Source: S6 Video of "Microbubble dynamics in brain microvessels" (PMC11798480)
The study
The authors put SonoVue microbubbles into the brain vessels of juvenile Wistar rats (postnatal day 5-15), by perfusing them shortly after death with bubbles and a dark dye (Evans Blue or blue India ink; which one is not stated for this movie). They cut live 250-µm cortical slices and film how single bubbles respond to focused ultrasound pulses like those used to open the blood-brain barrier.

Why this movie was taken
It belongs to the millisecond-timescale recordings, which cover a whole long pulse. A slice with a microbubble in a microvessel receives one 10-ms pulse (1 MHz, peak-negative pressure 0.4 MPa). Single panel, greyscale transmitted light, 40x water-dipping objective, 5,581 frames per second (about 0.18 ms per frame), no fluorescence. There is no blood flow. The printed clock runs from -3.5 to 23.3 ms; zero is presumably the pulse start. The direction of ultrasound is not stated for this movie. The field is about 97 x 64 µm (0.16 µm per pixel); by that value the unlabelled scale bar is about 10 µm.

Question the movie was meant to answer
How do a microbubble, its vessel and the surrounding tissue behave before, during and after a millisecond-long ultrasound pulse?

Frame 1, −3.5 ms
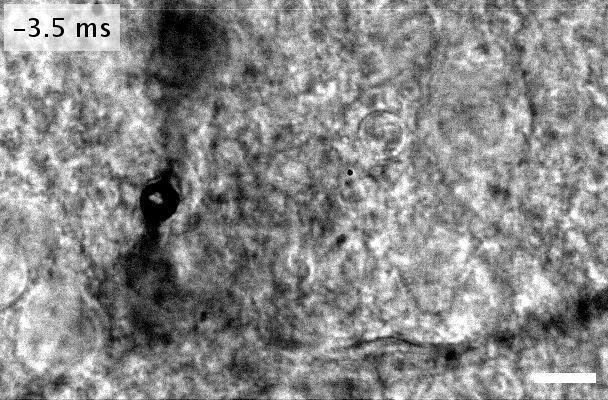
A gas microbubble sits at rest inside a cortical capillary, before any ultrasound has reached it. In life, this capillary is a tube of endothelial cells sealed by tight junctions, resting on a basement membrane with pericytes and wrapped by astrocyte endfeet. Together they form the blood-brain barrier, which keeps most large or polar molecules out of the neuropil. This tissue was perfused after death, so there is no flow to carry the bubble along, and dye probably darkens the lumen.

The bubble, a lipid-shelled sphere of sulfur hexafluoride, appears as a disc about 6–7 µm wide, dark because gas refracts light away, with a bright centre. It is as wide as or wider than the narrow dark vessel segments above and below it, so it probably fills the lumen and touches the endothelium. A fine line curving over its upper edge may be the vessel wall. The vessel blurs where it leaves the focal plane. Pale, rounded profiles nearby are probably neuronal or glial cell bodies within granular neuropil.

The gas is compressible, so the coming 1-MHz pulse should make the bubble swell and shrink every microsecond, far faster than these frames can follow. The test is how this load moves or deforms bubble, wall and tissue, and whether they recover.

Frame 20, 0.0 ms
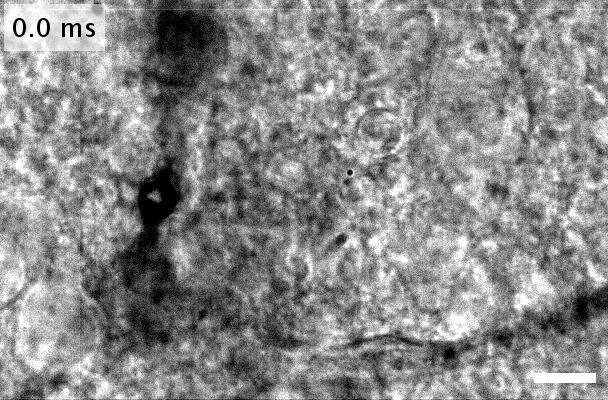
The ultrasound has apparently just reached the bubble, and the bubble is starting to oscillate inside its capillary. Until −0.6 ms it kept its size and moved only about 0.3 µm, together with the whole field, as expected for a shelled gas bubble held without flow; that slow drift is a background movement, because no sound had arrived. At 0.0 ms, darkness fills the thin bright gap between its upper edge and the fine line thought to be the vessel wall, and its outline becomes less round, tapering along the vessel. The surrounding tissue stays in focus, so defocus is a poor explanation.

One frame interval spans about 180 acoustic cycles, so this shape is probably a blend of swollen and shrunken states, not steady growth. The bubble may be bulging mainly along the lumen because the wall and neuropil resist sideways expansion, although a small displacement toward the wall could also close the gap.

The wall and nearby cells show no clear lasting distortion, and dye has not visibly spread into the neuropil, though barrier opening cannot be judged from this.

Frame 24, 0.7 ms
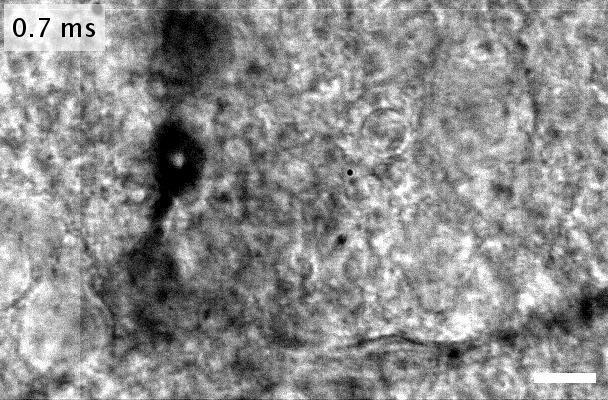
The ultrasound is now driving the bubble along its capillary. It moves about 7 µm, roughly one bubble width, toward the upper vessel segment within 0.4 ms, peaking near 20 mm/s, then nearly stops. Without flow, acoustic radiation force is the likely push, and the narrow lumen probably steers it. The bubble stretches along the vessel and temporarily loses its bright centre, then becomes rounder and broader by 0.7 ms, perhaps where wall and tissue yield more. A thin dark tail still joins it to the lower segment, either dyed lumen or a trailing part of the gas.

The surrounding tissue also shifts sideways by nearly 1 µm, far less than the bubble, so it too is probably being pushed. A pale cell-like profile beside the path loses its outline, through deformation or defocus.

Displacement now explains the gap closing at 0.0 ms better than bulging does. The path follows the vessel, but a breach of the wall cannot be excluded.

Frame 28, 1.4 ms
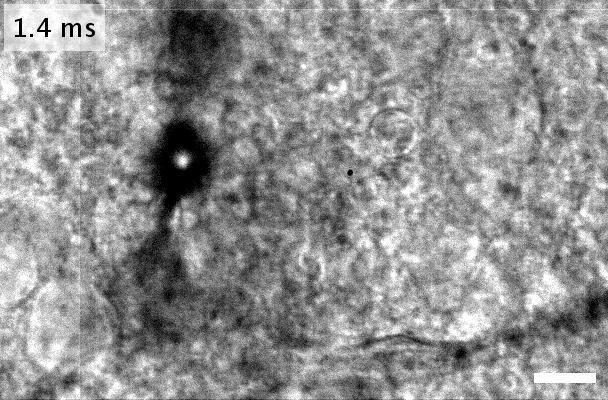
The bubble has lodged at its new site, and it now mostly travels with the tissue instead of along its capillary. It makes no further net progress toward the upper vessel segment, although the ultrasound should still be on. Radiation force is probably balanced by resistance from the wall, a narrowing lumen or the surrounding neuropil.

Bubble, dyed vessel segments and distant cell outlines all drift sideways together by about 1 µm. Because cells tens of micrometres away move similarly, the ultrasound is probably pushing the slice as a whole, either directly or through the bath, and not only through the bubble. This slow creep contrasts with the bubble's earlier dash.

The bubble's outline becomes more symmetrical and softer-edged, and its bright centre strengthens. It may be settling into a steadier oscillation, though a small shift of the bubble in depth could contribute; distant cell outlines stay sharp, so the slice itself has not left focus. The dark tail persists but looks shorter, so any trailing gas may be rejoining the bubble. No dye spread is evident.

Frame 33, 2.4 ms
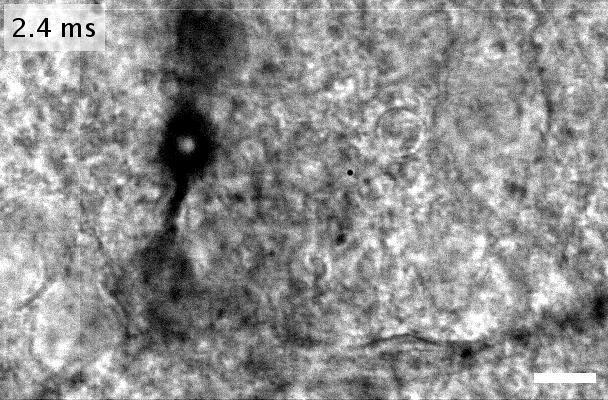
The bubble has broken free of its lodging and is advancing along its capillary again, so the resting balance I inferred at 1.4 ms was only a pause. It gains about 2.5 µm toward the upper vessel segment, mostly by 2.0 ms, several times slower than its first dash. Cells, vessel segments and bubble also continue their shared sideways drift of about 1 µm, so only the lengthwise motion belongs to the bubble.

While moving, the bubble is lopsided with a broad rear shoulder and a dimmed centre; by 2.4 ms it is rounder and its centre partly recovers. Radiation force is probably squeezing it past a resistant stretch of wall.

The dark tail lengthens rather than shortens, which weakens my idea of trailing gas rejoining the bubble. It now occupies ground the bubble has vacated, but is much narrower. If it is dyed lumen, the bubble was distending the capillary and the elastic wall has recoiled behind it; a drawn-out thread of gas remains possible. No dye visibly enters the neuropil.

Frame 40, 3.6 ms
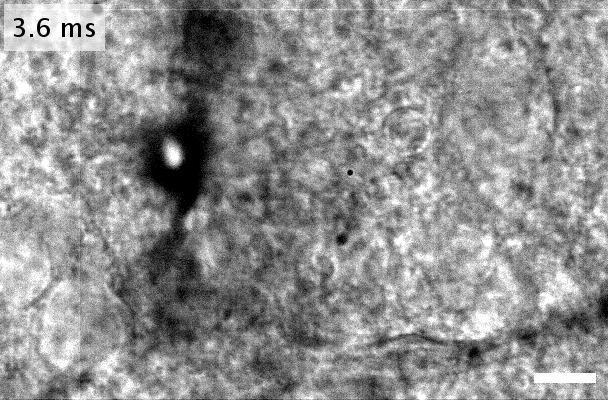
The bubble stops advancing along its capillary and pushes sideways, so the vessel no longer steers its path. Until about 3.1 ms it rides with the slice; it then reverses, moving nearly 4 µm against the continuing tissue drift in about 0.5 ms and slipping back slightly toward the lower segment. Because the rest of the slice keeps drifting the other way, this motion belongs to the bubble or its local wall.

The bubble now sits beside the line joining the two vessel segments, while a dark strip, probably dyed lumen, remains along that line. A steady push in one direction does not explain this move: primary radiation force typically follows the sound [PMC7605868], and it probably pushes the slice the opposite way. Recoil from a strained wall, or lopsided oscillation against it, is more likely. The bubble may be ballooning one side of the wall into soft neuropil or breaking through it. These frames cannot separate the two, and no dye plume is evident.

The bubble's dark body broadens and its bright centre grows and lengthens, suggesting it is deforming or swelling, although tilt or movement out of focus could contribute. The tail shortens into a wedge, so trailing gas becomes plausible again.

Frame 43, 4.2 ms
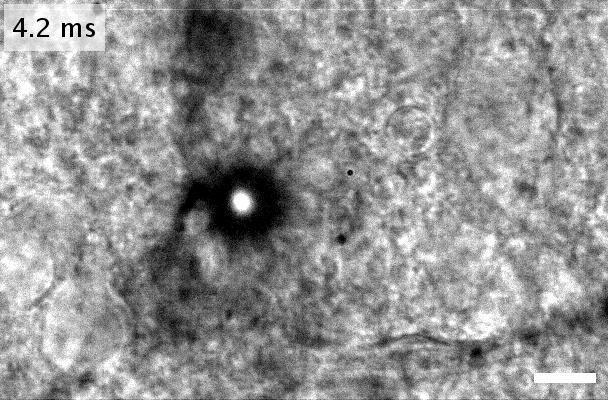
The bubble has probably left its capillary and entered the neuropil. It reverses its earlier sideways push, crosses the vessel's line and travels about 13 µm to the opposite side, also slipping back toward the lower segment. Roughly two-thirds of this comes by 3.8 ms, near 50 mm/s, the fastest motion so far; it then slows as tissue resists. Cells drift only about half a micrometre in the same direction, so the bubble is being driven through or against local tissue, and a shared direction now fits radiation force.

Pale tissue now separates the bubble from the vessel's line, except for a narrow, hooked dark neck running to the lower segment. That favours escape through torn endothelium and basement membrane over simple wall ballooning, though a stretched wall pouch or unseen side branch remains possible. In chick membrane vessels at higher pressures, bubble escape did perforate the wall enough to let red cells out [PMC10945333]. The neck may be dyed fluid, trailing gas or pulled wall.

The bubble smears during the dash, then rounds up to about 14–15 µm across, perhaps because it is oscillating more freely in softer surroundings; its soft edge means that blur or defocus may add to its width.

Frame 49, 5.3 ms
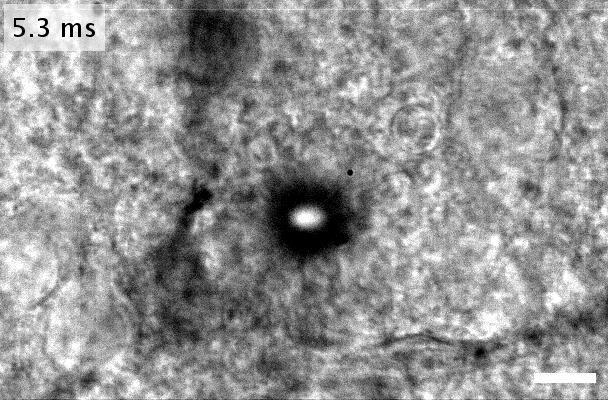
The bubble is now travelling through the neuropil, apparently detached from its capillary. It moves about 11 µm farther from the vessel in 1.1 ms, mostly near 9 mm/s, with one faster jump at 4.5–4.7 ms of nearly 20 mm/s. Distant cells drift less than 1 µm, so radiation force is probably still driving the bubble; similar bubbles can tunnel into fibrin clots and agarose [PMC7605868]. Tissue flanking the path is pushed outward by about 0.4–0.5 µm on both sides, so membranes and processes are being parted, and some are perhaps torn.

The dark neck parts from the bubble at about 4.5 ms and leaves a dark stub at the vessel. By 5.3 ms a broad band of pale tissue separates the two. This weakens the stretched-pouch explanation and strengthens escape through the wall, although an unseen side branch remains possible. The stub may be trapped gas, dyed fluid or crumpled wall.

No open tunnel is visible in the bubble's wake, so the soft neuropil probably springs back within a millisecond; that would not mean it is undamaged. No spreading dye plume is evident. The bubble stays about 14 µm across.

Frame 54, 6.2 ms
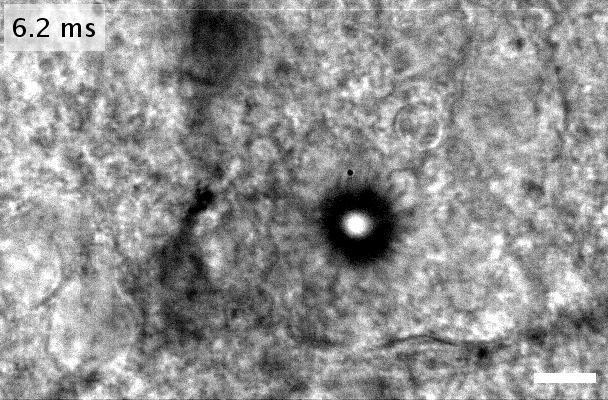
The bubble is still being driven through the neuropil, but in an uneven, stick-slip way. It travels about 8 µm farther from the capillary in 0.9 ms, slowing from about 12 mm/s to 3–4 mm/s by 5.8–6.0 ms. In the last frame interval it lurches about 3.5 µm, near 19 mm/s, veering slightly in the direction of the lower vessel segment. Because distant cells drift only about half a micrometre, the bubble is moving relative to its tissue. Steady radiation force meeting patchy resistance would produce this: the bubble probably stalls against tougher processes, cell membranes or extracellular matrix until they stretch aside or tear. Tissue flanking the path is spread outward by up to about 0.7 µm, and a rounded cell-like profile ahead is dragged forward by about as much, beyond the slice's drift, so the load reaches several micrometres past the bubble's surface.

The bubble's shape fits stick-slip. Its bright centre lies lengthwise along the path at 5.3 ms, turns crosswise while the bubble slows, as if it were flattened against an obstacle, and rounds up after the lurch; changing shape oscillations could do the same.

The stub stays at the vessel, and the neuropil shows no clear open track behind the bubble. The bubble narrows from about 14 to 13 µm as its edge sharpens, perhaps because it is returning to focus.

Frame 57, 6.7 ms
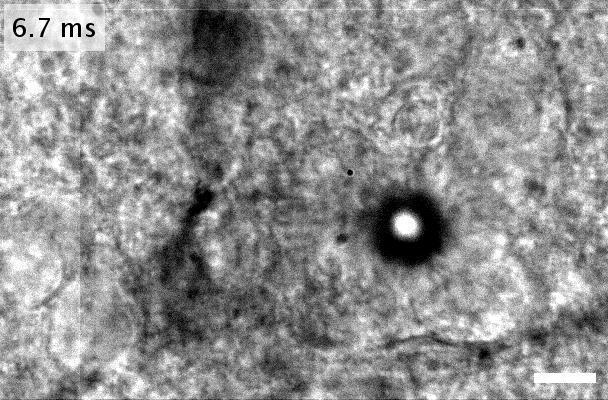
The bubble keeps moving through the neuropil without stalling, and the tissue it passes parts and then closes. It travels about 8 µm farther from the capillary in 0.5 ms, slowing from roughly 17 to 12 mm/s, while the stub at the vessel barely moves. Radiation force has probably driven it past the tougher patch that slowed it earlier, into tissue that yields more evenly.

A rounded cell-like profile beside the path is pushed outward by about 0.7 µm relative to distant tissue, and tissue on the opposite side moves about as far the other way. Their forward drag begins to relax as the bubble draws level. Neuropil already passed is springing inward again; on one side its outward shift falls from about 0.6 to 0.1 µm within about a millisecond. This largely elastic recoil explains why no open tunnel remains, although matrix and processes could still be torn within the route.

A small dark spot exposed at the bubble's rear is not shed gas: it was visible before the pulse and keeps its place in the image while tissue moves past, so it belongs to the optics. The bubble narrows slightly, from about 13 to 12.5 µm. Its bright centre shifts toward the rear, perhaps because resistance deforms it, or because it tilts in depth.

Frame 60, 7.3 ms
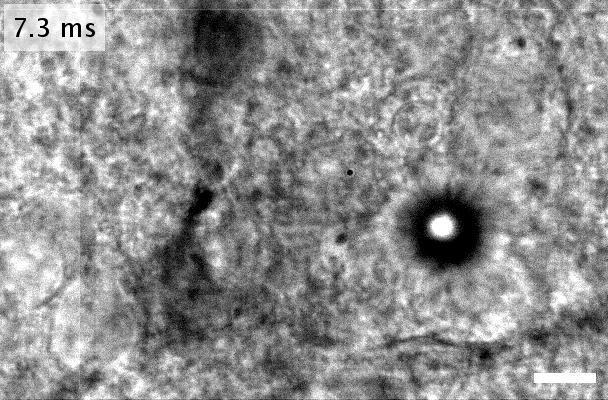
The bubble is still being driven through the neuropil on a nearly straight course, with no stall or lurch. It moves about 6 µm farther from the capillary in 0.5 ms, holding near 11–12 mm/s before easing to about 10 mm/s. The vessel stub stays put, so this is motion through tissue, with radiation force probably nearly balanced by resistance. The final slowing may mark stiffer tissue near the pale cell-like profile ahead, but one interval is weak evidence.

The bubble stays about 12.5 µm wide. Its outline changes: a small bump appears near the leading edge at 6.9 ms, and by 7.3 ms its upper edge is ragged and its rear edge blurred. Shape oscillations blended within each exposure could cause this, as could membranes or matrix catching on the surface.

The rounded cell-like profile beside the path becomes fainter, perhaps deformed or tilted from focus. It remains pushed outward by about 0.7 µm but has lost most of its forward drag, as expected when a load passes through elastic tissue. No tunnel or dye plume is evident.

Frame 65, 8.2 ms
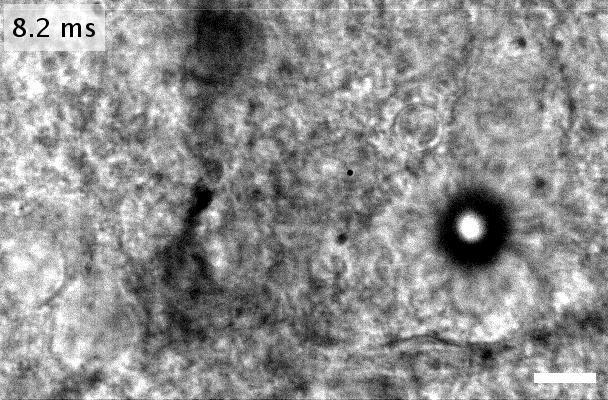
The bubble has slowed sharply in the neuropil and no longer holds the straight course of the last note. It gains only about 4.5 µm away from the capillary in 0.9 ms, ending near 3–4 mm/s. At 7.5–7.6 ms it lurches forward while veering about 1 µm to one side; it edges on, then springs back about 1 µm by 8.0 ms. Nearby landmarks barely move, so radiation force is probably pressing it into a resistant patch that deflects it and recoils, or it is slipping around an obstacle.

From about 7.8 ms, fine dark lines fan from its leading edge, one bordering the pale cell-like profile ahead. These may be processes or cell borders pulled taut or folded by the load, although some could be optical fringes. Tissue beside this stretch is spread outward by about 0.8 µm.

Behind the bubble, the rounded profile that had faded regains its outline and moves inward by about 0.3 µm, suggesting a reversible distortion; it does not show that the cell is undamaged. The bubble stays about 12.5 µm wide, with a smoother edge.

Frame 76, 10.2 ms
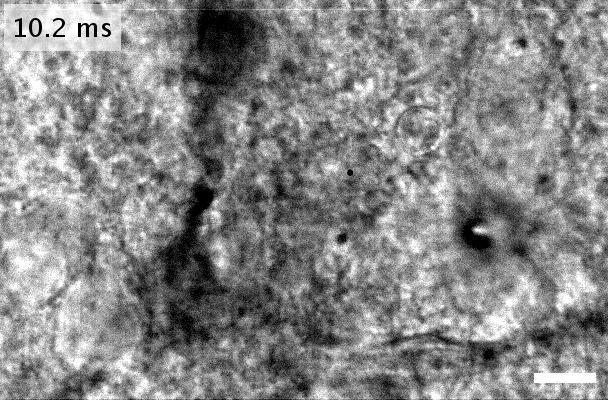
The ultrasound pulse has apparently ended, and the bubble has shrunk abruptly in the neuropil. Until 10.0 ms it still creeps away from the capillary in small forward and backward steps, gaining about 3 µm at a mean of just under 2 mm/s, as radiation force presses it against resistant tissue. It keeps its width of about 12.5 µm, with a pointed corner growing at the leading edge, and tissue beside it stays spread outward by about 0.8 µm.

By 10.2 ms only a dark, notched crescent about 5 µm wide remains, lying toward the vessel side of the space the bubble had filled. Matching the 10-ms pulse, this fits driven oscillation stopping, so the earlier width was probably maintained by sound and overstated the gas volume. The crescent and the faint grey halo around it may be one exposure spanning the last oscillations and the shrunken bubble; disrupted tissue or fluid in the vacated space is possible too. Fragmentation or gas loss cannot be judged from this frame.

The fan of lines fades, but the one bordering the pale profile persists, favouring a real cell border there. The vessel stub stays put.

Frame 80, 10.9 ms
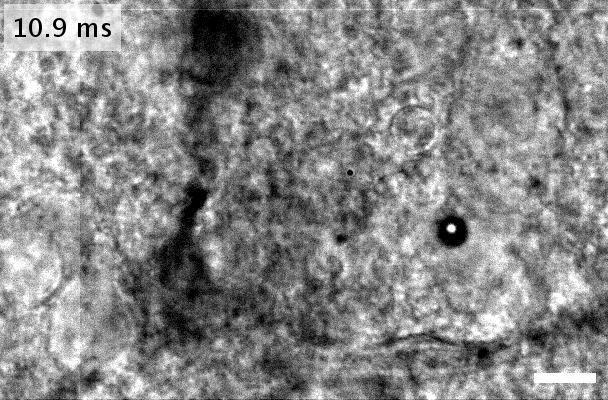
With the sound apparently off, the bubble recoils through the neuropil toward its capillary. By 10.4 ms it is a dark disc about 5 µm across; it then retreats about 2.7 µm by 10.9 ms, slowing from roughly 6 to 4 mm/s. Cells and the vessel stub drift back only about 1 µm, so the bubble also moves relative to distant tissue. Stretched processes and matrix are probably releasing stored elastic strain now that radiation force has gone. Tissue beside the bubble also moves inward by about 0.3 µm as the space it held open closes, though it does not fully return to its original line.

The bubble's centre changes from oval to round as surface tension restores a sphere. The halo is gone by 10.4 ms, which supports blur within one exposure over a damaged remnant. Compared with 6–7 µm at rest, perhaps half the gas volume is lost, assuming that the disc shows the true gas width in both places.

No open cavity remains where the bubble was, but closure does not show that cells are unharmed.

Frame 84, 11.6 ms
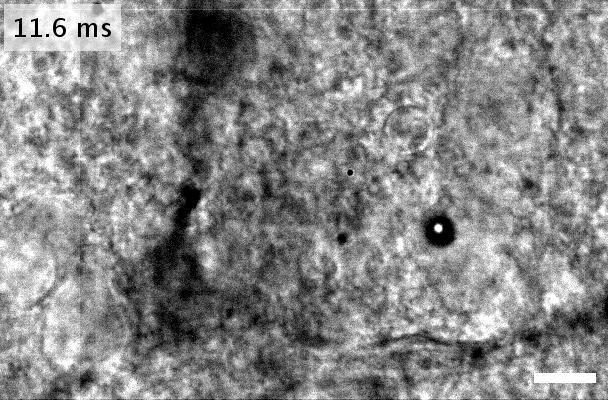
The bubble is still recoiling through the neuropil toward its capillary, but the elastic return is running down. It moves back about 2 µm in 0.7 ms, slowing from a little over 3 to about 2 mm/s. The vessel stub and the cell outlines return about 1 µm in the same direction, so roughly half of the bubble's motion is shared with the slice and half is relaxation of tissue around it. This unequal, decelerating return fits stretched processes and matrix damped by fluid. The bubble remains about 40 µm from the vessel, so most of its displacement has not been reversed.

The bubble stays round and about 5 µm wide, showing no further measurable gas loss. Its earlier shrinkage therefore went with the end of driving, not with continuing rapid dissolution.

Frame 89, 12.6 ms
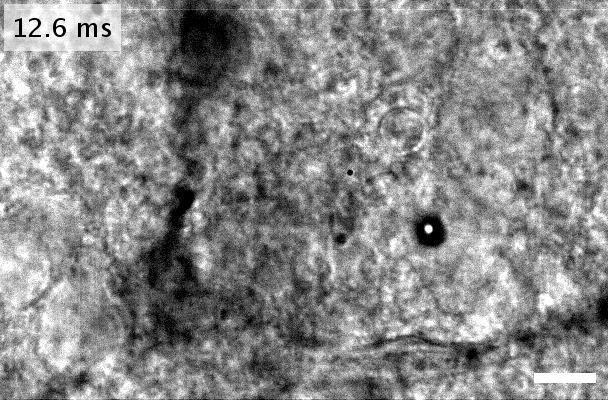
The neuropil has released most of its local elastic strain, and the bubble is now carried back mainly by the slice. It returns about 1.6 µm toward the capillary in 0.9 ms, slowing from about 2 to 1.5 mm/s. The vessel stub and distant cell outlines move about 0.9 µm the same way, so about two-fifths of the motion is local recoil, down from half. The bubble still lies nearly 40 µm from the stub, so the tissue has taken on a largely lasting rearrangement, at least on this timescale. Broken or displaced processes and matrix probably cannot pull it farther back, while the whole slice relaxes slowly, damped by fluid.

The bubble remains about 5 µm wide with a steady bright centre, so gas loss is not measurable. No dye plume appears around the stub.

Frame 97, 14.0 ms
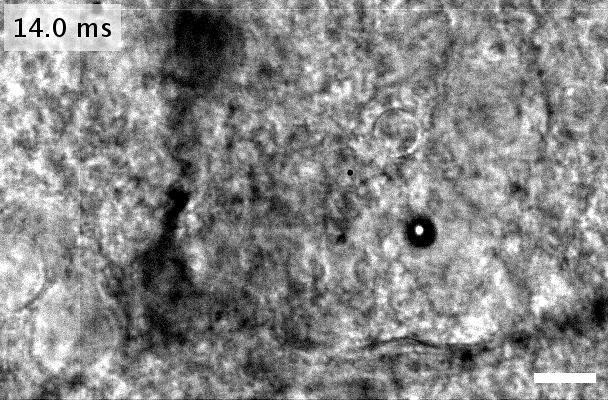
The slice is now doing most of the moving, carrying the embedded bubble back with it, while the local recoil of the neuropil has nearly run out. The bubble returns about 1.5 µm toward its capillary in 1.4 ms, slowing to about 1 mm/s. The vessel stub, a rounded cell-like profile and distant tissue all move about 0.9 µm the same way, leaving only some 0.5 µm of local motion. The bubble remains about 39 µm from the stub, so the tissue offers little elastic force to pull it home. Displaced or torn processes have probably closed around it.

The bubble stays round and about 5 µm wide, showing no measurable dissolution. No dye plume is evident.

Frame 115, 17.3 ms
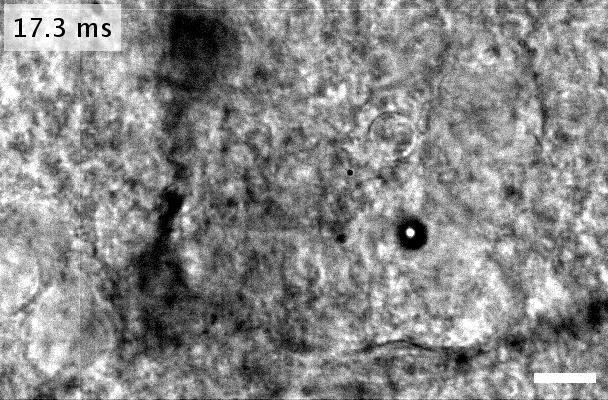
The slice's elastic recovery is fading, and the bubble is settling into its new position in the neuropil. The bubble returns about 1.4 µm toward its capillary in 3.3 ms, slowing from about 1 mm/s to roughly 0.3 mm/s. The vessel stub, the rounded cell-like profile and distant tissue move about 0.8–0.9 µm the same way, so no more than about 0.6 µm is local recoil. Everything also shares a slight drift toward the lower vessel segment, which may be background movement of the preparation. The long, slowing tail fits a soft, fluid-filled tissue whose matrix and processes relax against viscous drag. Because the bubble stays 38–39 µm from the stub, its displacement is probably plastic: the ruptured or parted neuropil closed around it and does not pull it home.

The bubble remains round and about 5 µm wide, so dissolution is not measurable. No dye plume is evident.

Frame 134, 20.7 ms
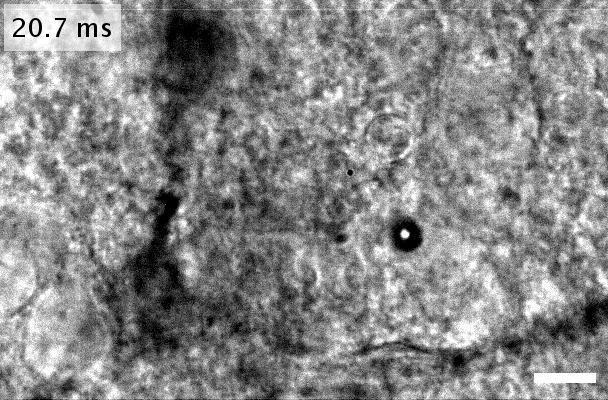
The neuropil now carries the bubble with it, and local elastic recoil is barely measurable. The bubble returns about 0.9 µm toward its capillary in 3.4 ms, slowing from about 0.3 to just under 0.2 mm/s. The vessel stub, the rounded cell-like profile and distant tissue move 0.5–0.6 µm the same way, so the bubble's distance from the stub stays between 38 and 39 µm. What remains is probably slow viscoelastic relaxation of the whole slice, with the bubble held by the matrix and processes around it. This supports a lasting displacement, at least on this timescale.

The bubble stays round and about 5 µm wide, so dissolution is still not measurable. A faint pale streak lies along part of its route. The same streak was visible before the pulse and shifts with the tissue, so it is probably a process or border already present, not a new seam where parted neuropil closed. No dye plume is evident.

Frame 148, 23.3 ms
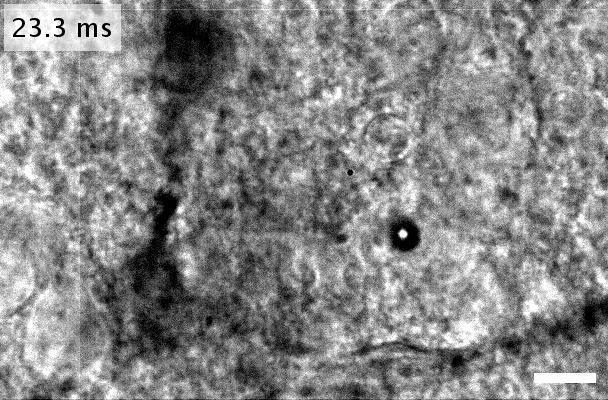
The slice has nearly come to rest, and the bubble remains embedded in the neuropil, well away from the capillary it started in. Bubble, vessel stub and rounded cell-like profile all creep about 0.2–0.3 µm the same way in 2.6 ms, near 0.1 mm/s. The bubble therefore stays about 38 µm from the stub, with no clear local recoil. Slow viscoelastic relaxation of the whole slice probably accounts for what movement is left.

The response thus has a reversible and a lasting part. The slice recovers most of its shared push, and neuropil well to either side of the route looks as it did before the pulse. Along the route itself the fine texture no longer matches, although it was still recognisable just before the bubble escaped, and some flanking tissue stays spread by 0.3–0.4 µm. Parted or torn processes have probably closed into a new arrangement, though a shift in depth could change texture too. The capillary wall was probably breached, but the tear itself is never resolved, and the tissue beside the vessel is no darker than before, so no dye plume shows in this short time.

The bubble stays round and about 5 µm wide, so any gas loss happened mainly before or as the sound stopped. Cell survival and barrier leakage cannot be judged here.

